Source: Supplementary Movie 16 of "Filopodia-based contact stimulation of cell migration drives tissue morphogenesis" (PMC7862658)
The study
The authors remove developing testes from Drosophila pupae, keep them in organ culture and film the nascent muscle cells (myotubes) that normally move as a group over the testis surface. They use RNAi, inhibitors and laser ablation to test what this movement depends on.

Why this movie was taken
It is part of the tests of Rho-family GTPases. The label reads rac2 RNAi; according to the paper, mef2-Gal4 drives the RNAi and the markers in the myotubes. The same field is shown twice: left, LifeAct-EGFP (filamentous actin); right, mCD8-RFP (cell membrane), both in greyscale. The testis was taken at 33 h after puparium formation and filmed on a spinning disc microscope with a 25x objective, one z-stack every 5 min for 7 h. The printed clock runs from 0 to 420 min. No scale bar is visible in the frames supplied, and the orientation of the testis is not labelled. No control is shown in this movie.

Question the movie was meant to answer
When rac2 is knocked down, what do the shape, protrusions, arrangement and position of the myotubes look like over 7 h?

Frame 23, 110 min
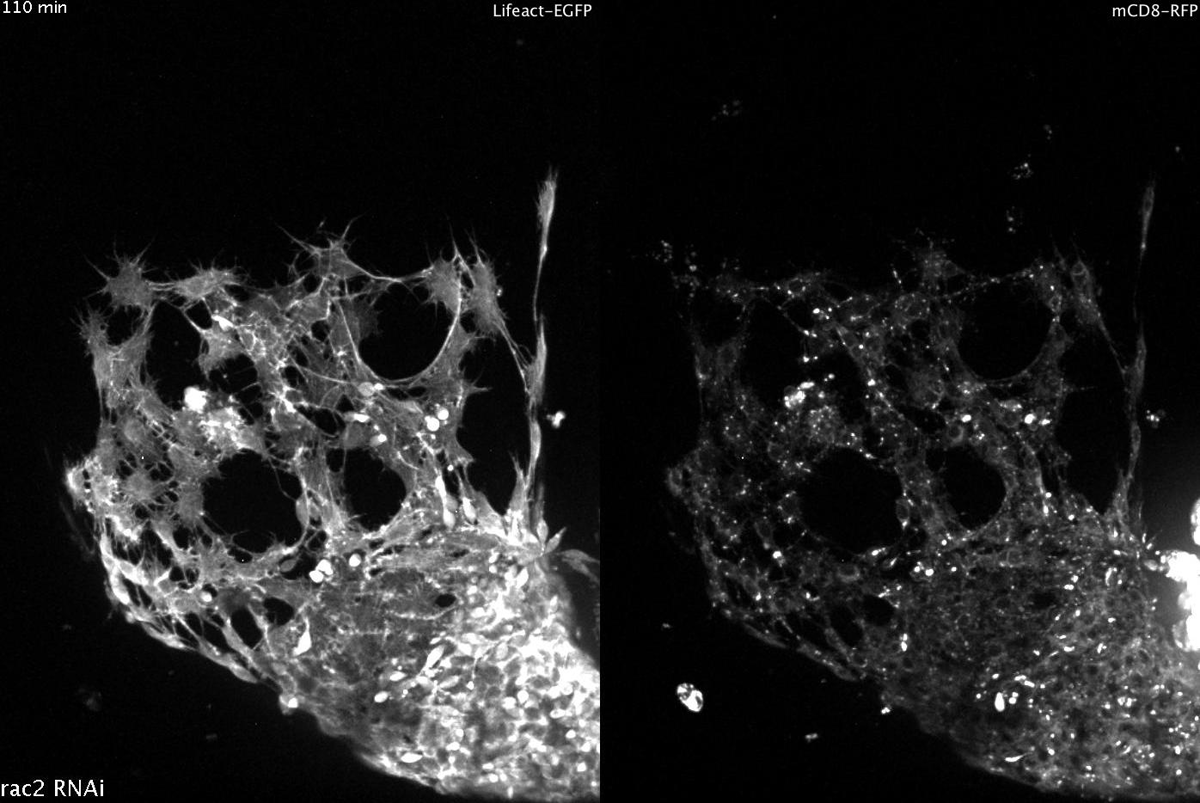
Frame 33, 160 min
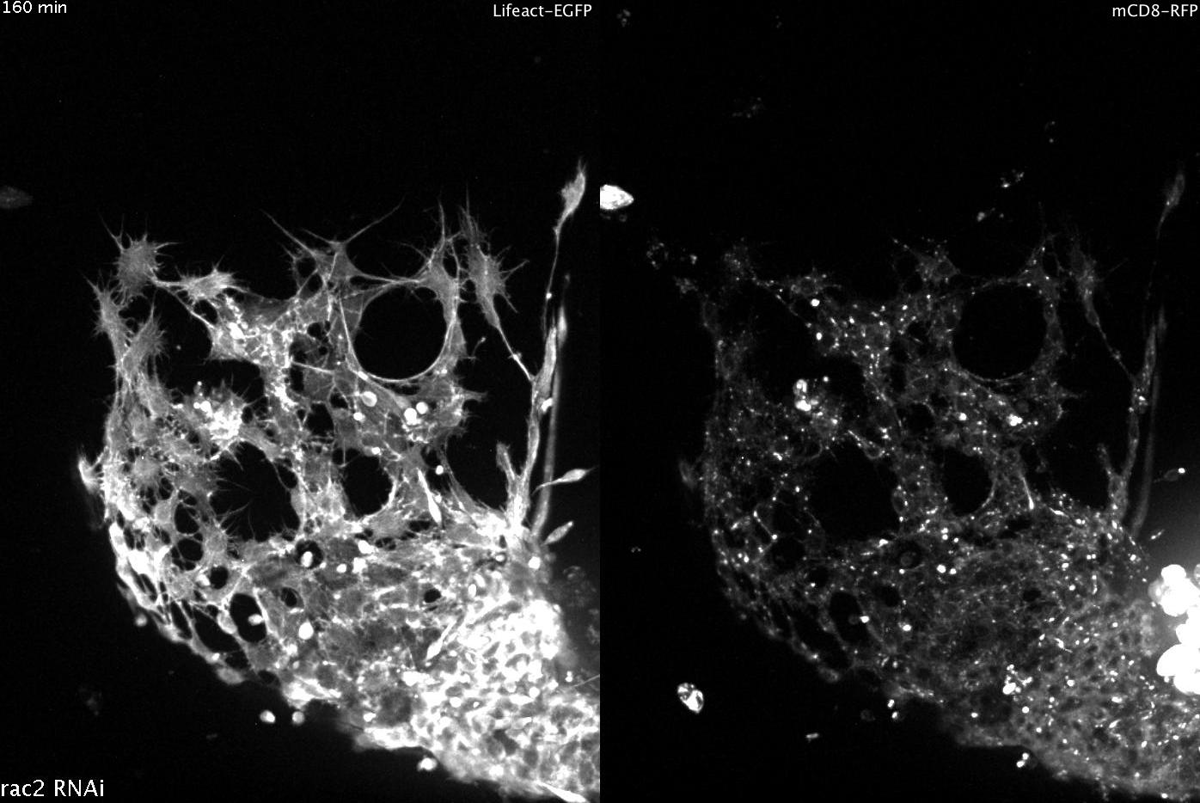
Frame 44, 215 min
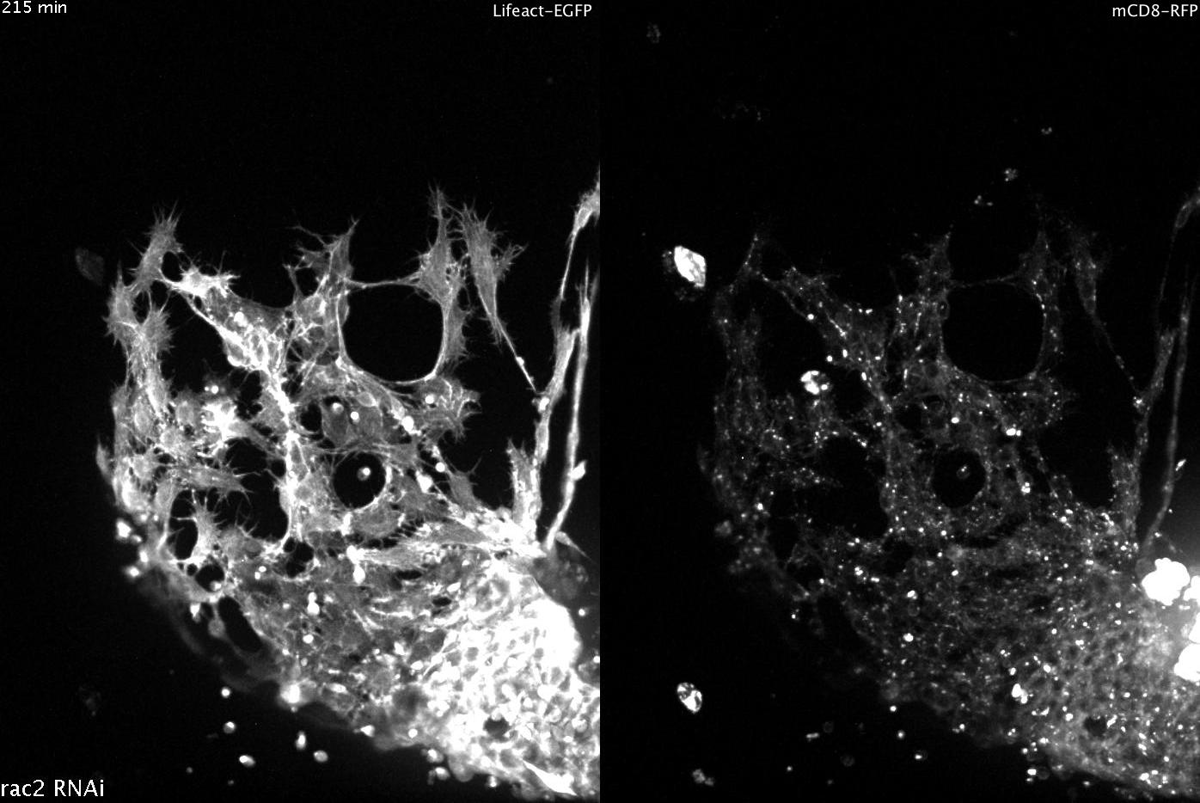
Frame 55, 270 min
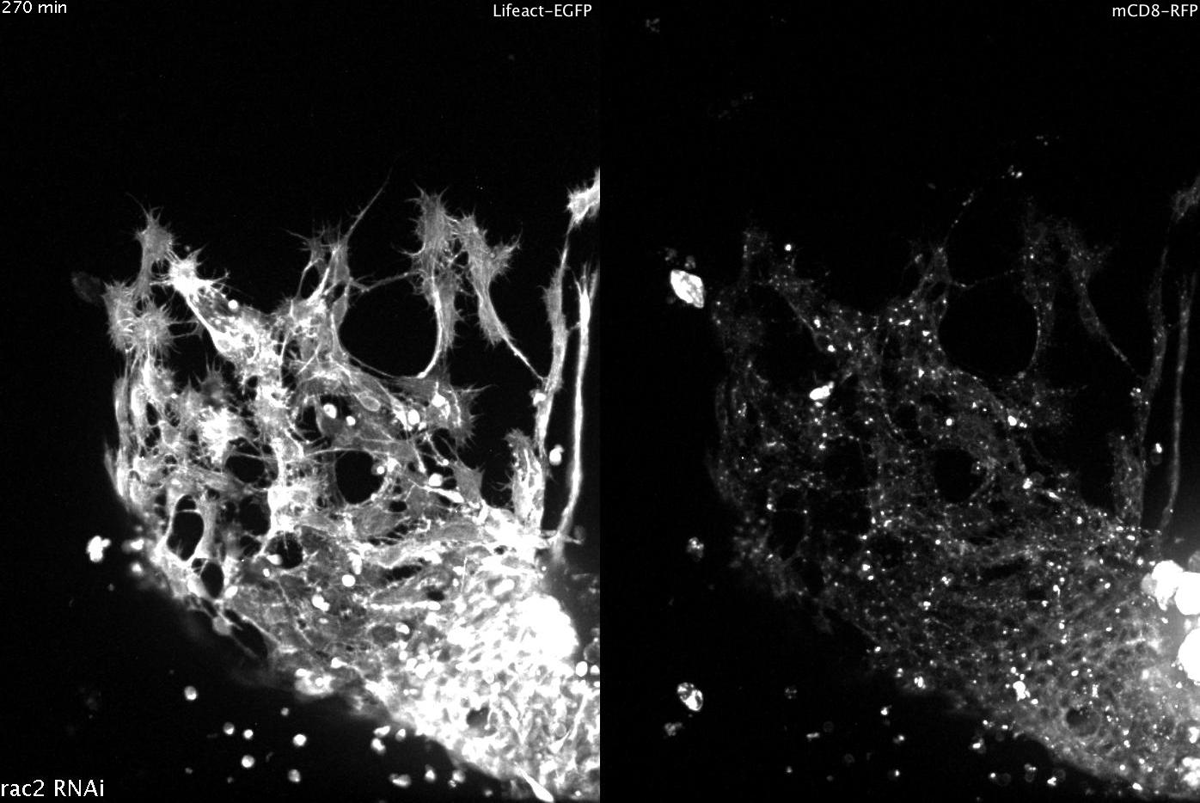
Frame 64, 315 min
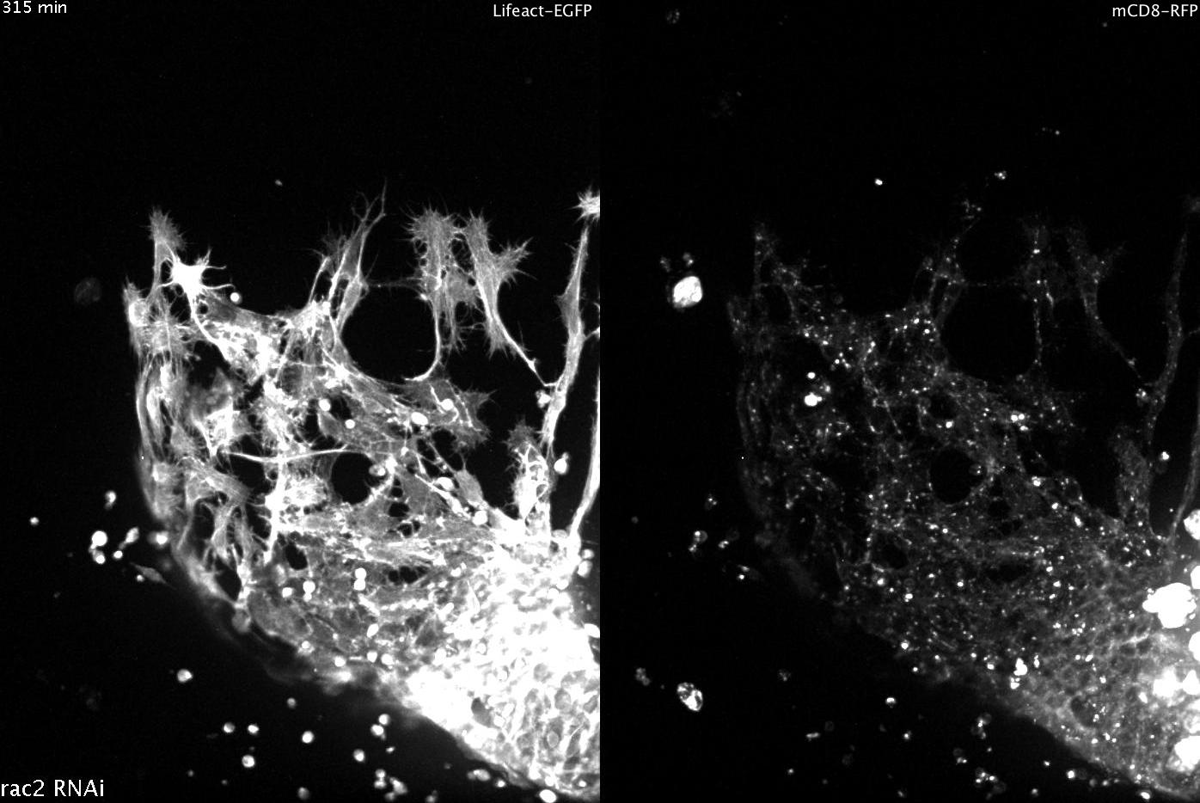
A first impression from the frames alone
Myotubes behind the front become aligned across the testis while front cells stay stretched along it. Seen: early on, actin in this zone is a spiky mesh without clear direction. From about 110 min, parallel actin-rich streaks appear, running roughly across the direction from base to front. By 225-395 min the cells there look like transverse bands and the new openings are transverse slits. Front and margin cells instead run lengthwise. Known: the adult testis sheath contains circumferentially arranged muscle, and the sheath shapes the testis. Inference: transverse order may begin behind the front while leaders are still crawling, and could be linked to the later inward movement of the basal margin. The notes do not describe this ordering.

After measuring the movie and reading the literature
Weak crosswise muscle alignment behind the moving front
In one rac2 knock-down testis only a narrow strip of muscle cells behind the front becomes slightly more crosswise, and the same base-first crosswise alignment is clearer in the paper's own unperturbed movie and was partly described in 2017.

Drosophila testis muscle begins as spiky myotubes that crawl from the base of the pupal testis towards its tip and later lie around the tube as ring muscles. The first reader saw, in a rac2 RNAi testis, cells behind the front becoming crosswise while front cells stayed lengthwise.

Most of the crosswise claim does not hold. In the zone named, horizontal actin order does not rise: it increases in 4 of 12 tiles by frames 23-44 and in 6 of 12 by frames 45-64, and 11 of 12 tiles were near-horizontal in the first hour. Gaps there are mostly horizontal from the start. At the end the streaks turn oblique. What survives is a strip below the round gap, where order rises from 0.07 to 0.18 in 10 of 12 tiles; in the membrane channel 8 of 12 rise, by 0.05±0.03. The strip was chosen after looking and comes from one testis. Simulated display gain alone shifts order by up to 0.08. Front and margin texture does become more lengthwise.

The cause is untested; unwrapped stacks, myosin inhibition and cuts were not available. Optical flow shows the zone squeezed along an axis that fits the late oblique streaks. The strip itself is squeezed by mid-movie, but at about 46 degrees to the streaks. An early, weak start of ring-muscle order remains the leading account of the strip, at about 45%.

The unperturbed middle panel of Movie 1 supports that account. Order rises in 12 of 12 tiles in both the basal and middle regions, and not in the apical region; bands form behind an edge that still moves. In its basal region, tissue flow runs against passive alignment. In the middle region compression may contribute. The left panel of the same movie, with its front still advancing, shows no such gain, so timing or stage matters.

The source paper says myotubes encircle the testis after migration, generating ring muscles. Fig. 6 and Supplementary Fig. 2 treat rac2 filopodia, adhesion and movement, not orientation. The nearest paper, PMC5769643, already describes basal myotubes elongating and building a sheath while those near the tip are nascent, and encircling cells after htl knock-down.

Left as new is only a weak hint, in one rac2 testis, that crosswise order can start where cells hardly advance. The proposed link to the inward-moving margin was not supported.

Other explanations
1. Compression or tilt in projection: about 35% for the strip, about 65% for the late oblique streaks. For: whole-zone stretch fr 1-85 is 1.04 by 0.68 with long axis -30 deg, matching the late direction of -32 deg; in the strip it is 0.87 by 0.53 for fr 1-44 (long axis 46 deg) and 0.84 by 0.64 for fr 1-85 (long axis 4 deg, as the streaks). Against: the mid-phase strip axis of 46 deg is not the streak direction of about 0 deg; the whole zone shrinks almost equally in fr 1-44 (0.87 by 0.82). Flow recovers synthetic shifts, but 84-frame sums are approximate. 
2. Display scaling and saturation: about 10-15%. For: gain test, up to 0.08. Against: RFP, which dims overall, shows the same sign. 
3. A rac2-specific order: under 5%; the unperturbed movie shows more. 
4. Tension around the round gap aligning its neighbours: untested, about 10%; the strip borders the gap.

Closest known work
Nearest: PMC5769643 (opened; passages). At 44 h APF wild-type 'myotubes at the basal testis end already started to elongate and to build a sheath', set against nascent myotubes near the tip; in htl RNAi, myotubes 'had started to stretch while encircling the testis tube'. Same: base-first elongation and encircling, also in a knock-down. Differs: fixed tissue, later, no orientation measurement, not rac2. Left as new: only the same sign, weakly, in one rac2 RNAi testis. 
PMC7862658 (source, opened): ring muscles after migration, Fig. 1g and Movie 1; control, not rac2. 
PMC4725342 (opened; passages): myotubes do not yet surround the testis at 40 h APF; adult fibres encircle it. 
PMC11898445 (opened; passages): adult defects with mir-276a; passages read give no timing.

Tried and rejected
Whole zone gains transverse order: no, 4-6 of 12 tiles. Slits as a new feature: no, transverse from the start. One rigid rotation of the sample: regional rotations over fr 1-85 differ in sign (zone +12, front -4, base -2 deg). Gain and clipping as negligible: no. Isotropic shrinkage as excluding compression: true of the zone but not of the strip, so the probability was lowered. Tissue outline as an axis: right edge leaves the frame, so image horizontal was used and 'transverse' is approximate. Literature searches returned the same few testis papers.

